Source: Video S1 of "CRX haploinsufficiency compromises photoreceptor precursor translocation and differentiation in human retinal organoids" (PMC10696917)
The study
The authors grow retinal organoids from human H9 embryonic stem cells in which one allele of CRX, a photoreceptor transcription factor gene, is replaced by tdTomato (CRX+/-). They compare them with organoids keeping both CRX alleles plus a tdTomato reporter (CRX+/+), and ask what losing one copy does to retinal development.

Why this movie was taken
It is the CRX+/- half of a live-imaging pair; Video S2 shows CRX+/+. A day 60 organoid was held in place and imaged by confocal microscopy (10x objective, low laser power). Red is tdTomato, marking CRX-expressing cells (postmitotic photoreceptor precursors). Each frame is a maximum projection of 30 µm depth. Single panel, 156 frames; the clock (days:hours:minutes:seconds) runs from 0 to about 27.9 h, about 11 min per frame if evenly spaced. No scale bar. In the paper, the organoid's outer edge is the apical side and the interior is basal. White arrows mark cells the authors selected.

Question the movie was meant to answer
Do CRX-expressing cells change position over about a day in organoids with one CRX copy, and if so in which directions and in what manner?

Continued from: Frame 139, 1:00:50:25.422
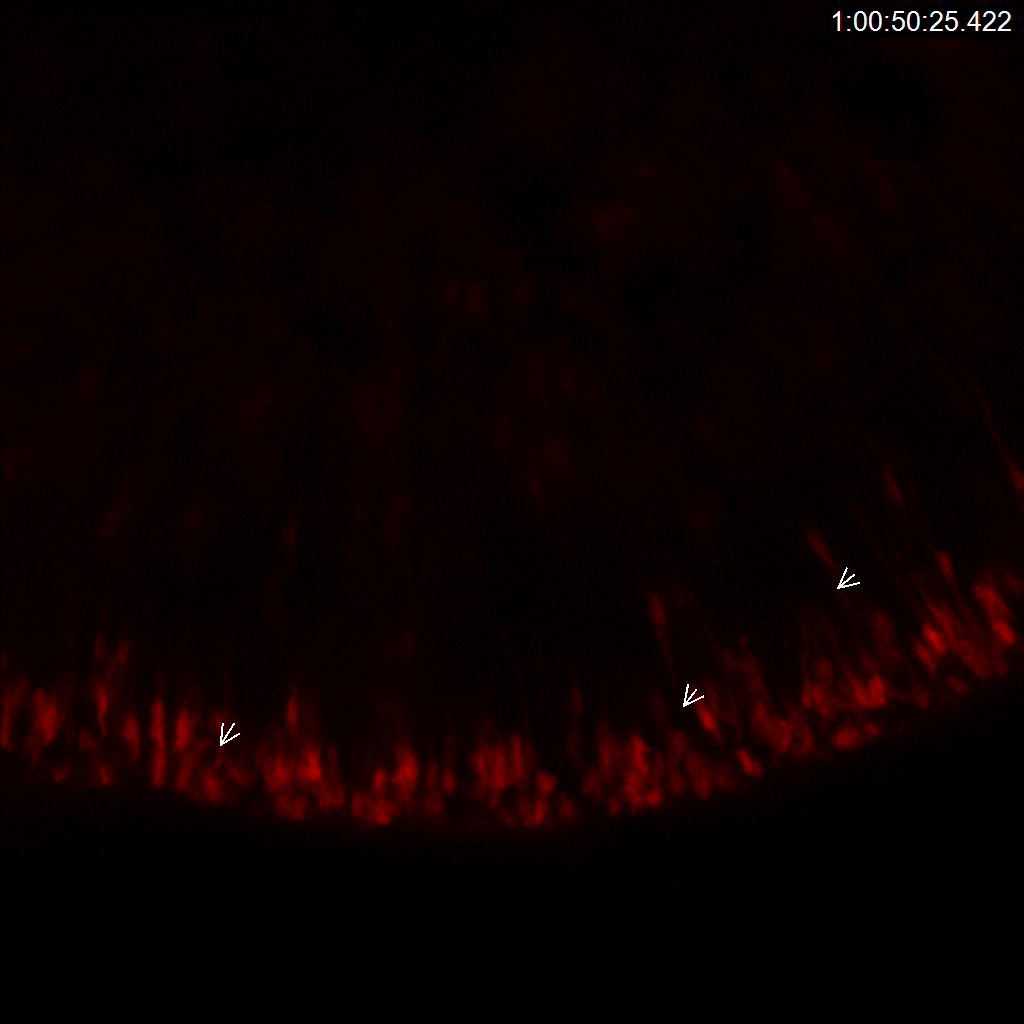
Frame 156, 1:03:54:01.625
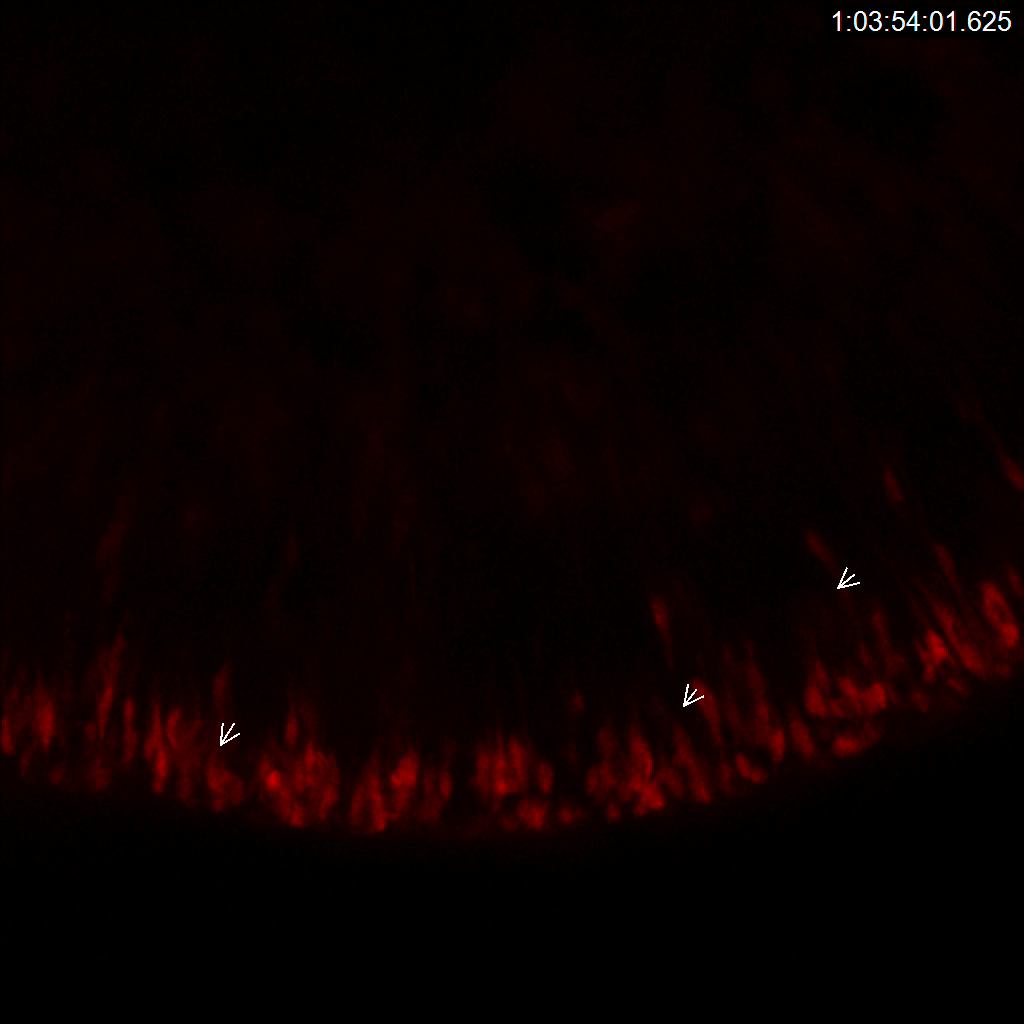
A precursor beside the first arrow now leaves the band basally in a fast step, while most of the layer holds its depth. Its soma sits dimly at the band's inner edge, below a thin basal process that is already extended. From about 26.4 hours the soma slides up this process by roughly one soma length in about an hour, tapering as it goes, then stops by about 27.4 hours. The smooth passage along an existing process suits somal translocation better than a cell rising into the imaged depth. Beside it, parallel spindles crowd into a compact cluster, and a forked pair further along resolves into one elongated, radially stretched profile.

Near the middle arrow, the spindle that had slid apically reverses: it lengthens and shifts back basally by about half a soma length, mostly after 26.6 hours. Its basal partner and the slender cells near the basal-most arrow rest. A dim spindle deeper in the tissue becomes clearer without travelling.

Over the day, CRX+/- precursors thus moved individually, in both radial directions, in bouts of an hour or two and in slower creeps, with long pauses between. Several reversed direction. Whether CRX dosage alters this requires the CRX+/+ movie.

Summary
CRX+/- photoreceptor precursors form an apical band, with radial processes along which somas slide. Most kept their place in this band throughout the 27.9 h, while the apical edge itself moved outward by up to about two-thirds of a soma length. A minority moved individually, in bouts and slow creeps between pauses. The basal-most arrowed cell dipped apically and returned within about 3 h, then crept basally by more than a soma length, mostly before 20 h. A soma at the middle arrow left the band at 13–15.3 h and later crept deeper. Its neighbour slid apically at 21.8–24 h, then partly reversed. Beside the basal-most arrow, a slender cell crept basally for 14 h and then returned most of the way. A deeper one slid apically by more than a soma length, mostly at 18–19.5 h. Both can be followed continuously. A last soma left the band beside the first arrow at 26.4–27.4 h. Traction along processes probably drives the fast steps, but no motor or cytoskeleton was imaged; slow basal creep could be passive. The inner population dimmed without directed migration.

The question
Answered for the sparse, traceable cells. CRX-expressing cells do change position in CRX+/- organoids, individually and in both radial directions, with pauses and reversals; most do not travel far. Basal movement is best supported at all three arrows: a day-long creep at the basal-most one and fast steps of about a soma length at the other two. Apical movement rests on the deeper slender cell, the middle-arrow neighbour and the early excursion of the basal-most arrowed cell. Projection and cells crossing in depth limit tracking inside the band. In the CRX+/+ movie, the authors describe mainly apical translocation, but there the apical edge and the tissue beneath it also drift outward, and at least one cell reverses. One organoid per genotype cannot establish a dosage effect.

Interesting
1. Basal steps could be as fast as apical ones: two somas each moved about a soma length in 1–1.5 h behind a process already extended, and adjacent cells near the middle arrow moved oppositely. In mouse rods, no comparably fast basal moves were found, and basal movement is thought to be passive (PMC8356022). Human precursors, or those with one CRX copy, may therefore also translocate basally by active traction. I am confident of the movement, unsure of the cause. Sparse labelling with 3D tracking in both genotypes, plus acute dynein, myosin or microtubule inhibition, would test it.

2. The inner tdTomato population faded by about 40% while the apical band kept its brightness. The inner zone of the CRX+/+ organoid also fades, by about a fifth, so the fading is not unique to reduced dosage. Apical cells may replace bleached reporter through stronger CRX promoter activity; deep-light loss or cell death could also explain it. The dimming is clear, its meaning very uncertain. Dark controls, a constitutive second reporter, a death marker and nascent CRX transcript imaging would help.

3. Band cells formed transient clusters and ring-like outlines, seen around 21 and 28 h. They may be making room for unlabelled neighbours, such as progenitors rounding for apical division, though overlap in projection could mimic rings. Confidence is low. A membrane label and a nuclear or mitotic reporter, imaged in single optical sections, would distinguish these.

